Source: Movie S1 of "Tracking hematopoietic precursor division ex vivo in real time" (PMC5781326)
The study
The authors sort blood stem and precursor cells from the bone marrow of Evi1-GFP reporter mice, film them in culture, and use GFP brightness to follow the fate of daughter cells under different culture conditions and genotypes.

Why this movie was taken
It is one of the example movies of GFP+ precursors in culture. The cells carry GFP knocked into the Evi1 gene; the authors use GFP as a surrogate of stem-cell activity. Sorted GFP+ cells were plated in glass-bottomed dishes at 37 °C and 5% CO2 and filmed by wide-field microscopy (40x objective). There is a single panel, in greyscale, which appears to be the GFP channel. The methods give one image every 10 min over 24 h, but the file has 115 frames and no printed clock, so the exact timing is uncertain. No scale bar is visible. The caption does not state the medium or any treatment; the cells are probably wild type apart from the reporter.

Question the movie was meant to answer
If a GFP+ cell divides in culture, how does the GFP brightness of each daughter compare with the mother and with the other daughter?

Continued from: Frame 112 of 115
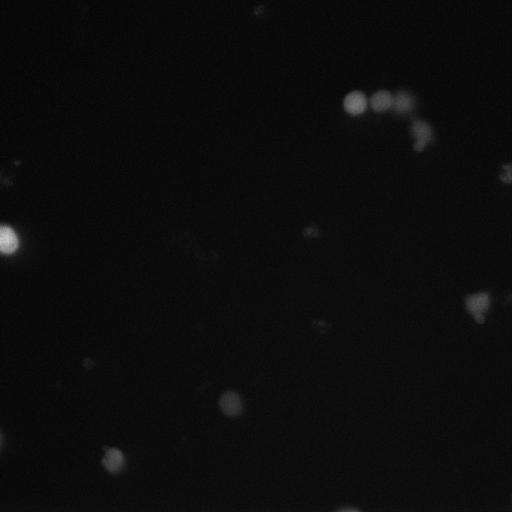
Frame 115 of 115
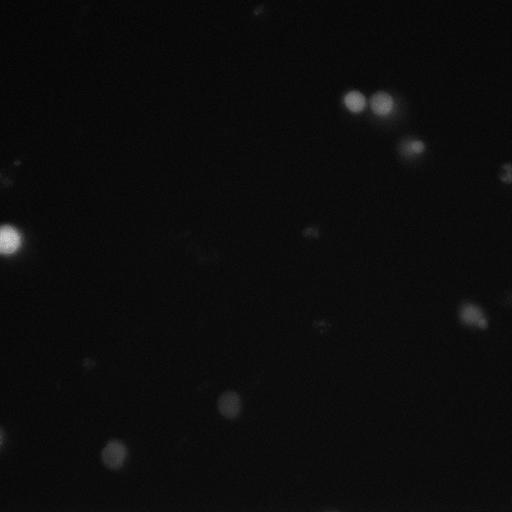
The lower-left cell survives to the end: its ragged, uneven body smooths and spreads into a rounder, dimmer cell by frame 115, with its total GFP intact. This argues against the death suspected at frame 112, so the roughness was probably reversible contraction or blebbing, and the dimming fits spreading rather than Evi1 loss.

The mobile daughter gives one more fair comparison. In frame 114 it is sharp and round, and its Evi1 reporter is close to that of its stationary sister, again favouring nearly equal GFP sharing. By frame 115 it has slipped over or under that sister, which brightens and gains a hazy flank; together they still hold about as much GFP as the mother did, so neither is lost.

The cell below the pair and the right-hand cell swing their hazy bodies around knobs that barely move, so both remain anchored. The movie thus ends with one convincing division, no clear reporter asymmetry and four deaths. Inherited GFP may still mask an early difference in Evi1 activity.

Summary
These Evi1-GFP precursors are loosely adherent cells that reshape constantly, probably by actin-myosin contraction, often pivoting around an adhesive tip. GFP fills each cell, so its apparent brightness depends on cell thickness and focus as well as reporter content; total GFP per cell is the safer measure. The movie would last about 19 h if frames are 10 min apart.

Repeated knobs, waists and lobes up to frame 87 all reversed or ended in death, so none was a division. Four tracked cells died: the dim left-edge cell at frames 42–44 (about 7 h), the left-hand cell at 44–46 (about 7.5 h), the cell below the central one at 69–71 (about 11.5 h) and the central cell, which fragmented at 85 and emptied by 90 (about 14–15 h). Three became ragged and one fragmented before their GFP went within one or two frames, which fits apoptotic collapse and then membrane rupture. The larger cell of the starting pair divided between frames 87 and 88 (about 14.5 h). The surviving single cells in full view kept their total GFP to within roughly 10–15%, with no sign of an Evi1 reporter switch. A patchy, immobile body at the right edge does brighten, from about frame 31 to 60, but it looks more like a dead or settling cell than Evi1 activation.

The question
The movie answers the question partly, from one division. In frame 88 the two similar-sized daughters hold about 48% and 50% of the mother's total GFP and match each other within about 5%. Each looks about a quarter dimmer than the mother because it is smaller and thinner, as expected when a diffusible GFP pool is shared by volume at nearly unchanged concentration. Whenever one daughter blurs or hides over the next frames, the cluster's total GFP stays the same, so both persist. In focused frames from 100 to 114 the mobile daughter carries about a tenth less GFP than the stationary one, a gap within what a touching bright neighbour and segmentation could cause. Overlaps hide which daughter is which, but the old neighbour is always distinguishable by its brightness. No asymmetry is evident, but inherited GFP could mask early differences in Evi1 activity, and about 4.5 h of follow-up is short.

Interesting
First, the right-hand cell keeps one tip within about a third of a cell diameter from about frame 13 to the end, while its body swings around it by about a cell diameter. The larger pair cell does the same from frames 19 to 48. This could be a focal adhesive site, perhaps uropod-like; in other work, cultured CD34+ precursors gather CD43 and CD44 in the uropod [PMC2794375]. I am fairly confident of the anchoring but not of its identity. Interference-reflection imaging, CD43, CD44 or integrin labelling, and blocking antibodies or blebbistatin would test it.

Second, four deaths among about a dozen starting cells, against one division, suggest that culture or light limits survival. I am confident of the sudden GFP loss, less so of the mechanism. Annexin V, a caspase reporter and a membrane-impermeant dye would define it; varying light dose and cytokines would separate the causes. Comparing many cells would show whether starting GFP predicts death.

Third, the dividing cell was already among the largest at frame 1 and gained only about a tenth in outline area and GFP before it divided. It may therefore have been well through the cell cycle, or already activated, when plated. With one event this is only a guess; a FUCCI reporter and size-sorted cells would test it.

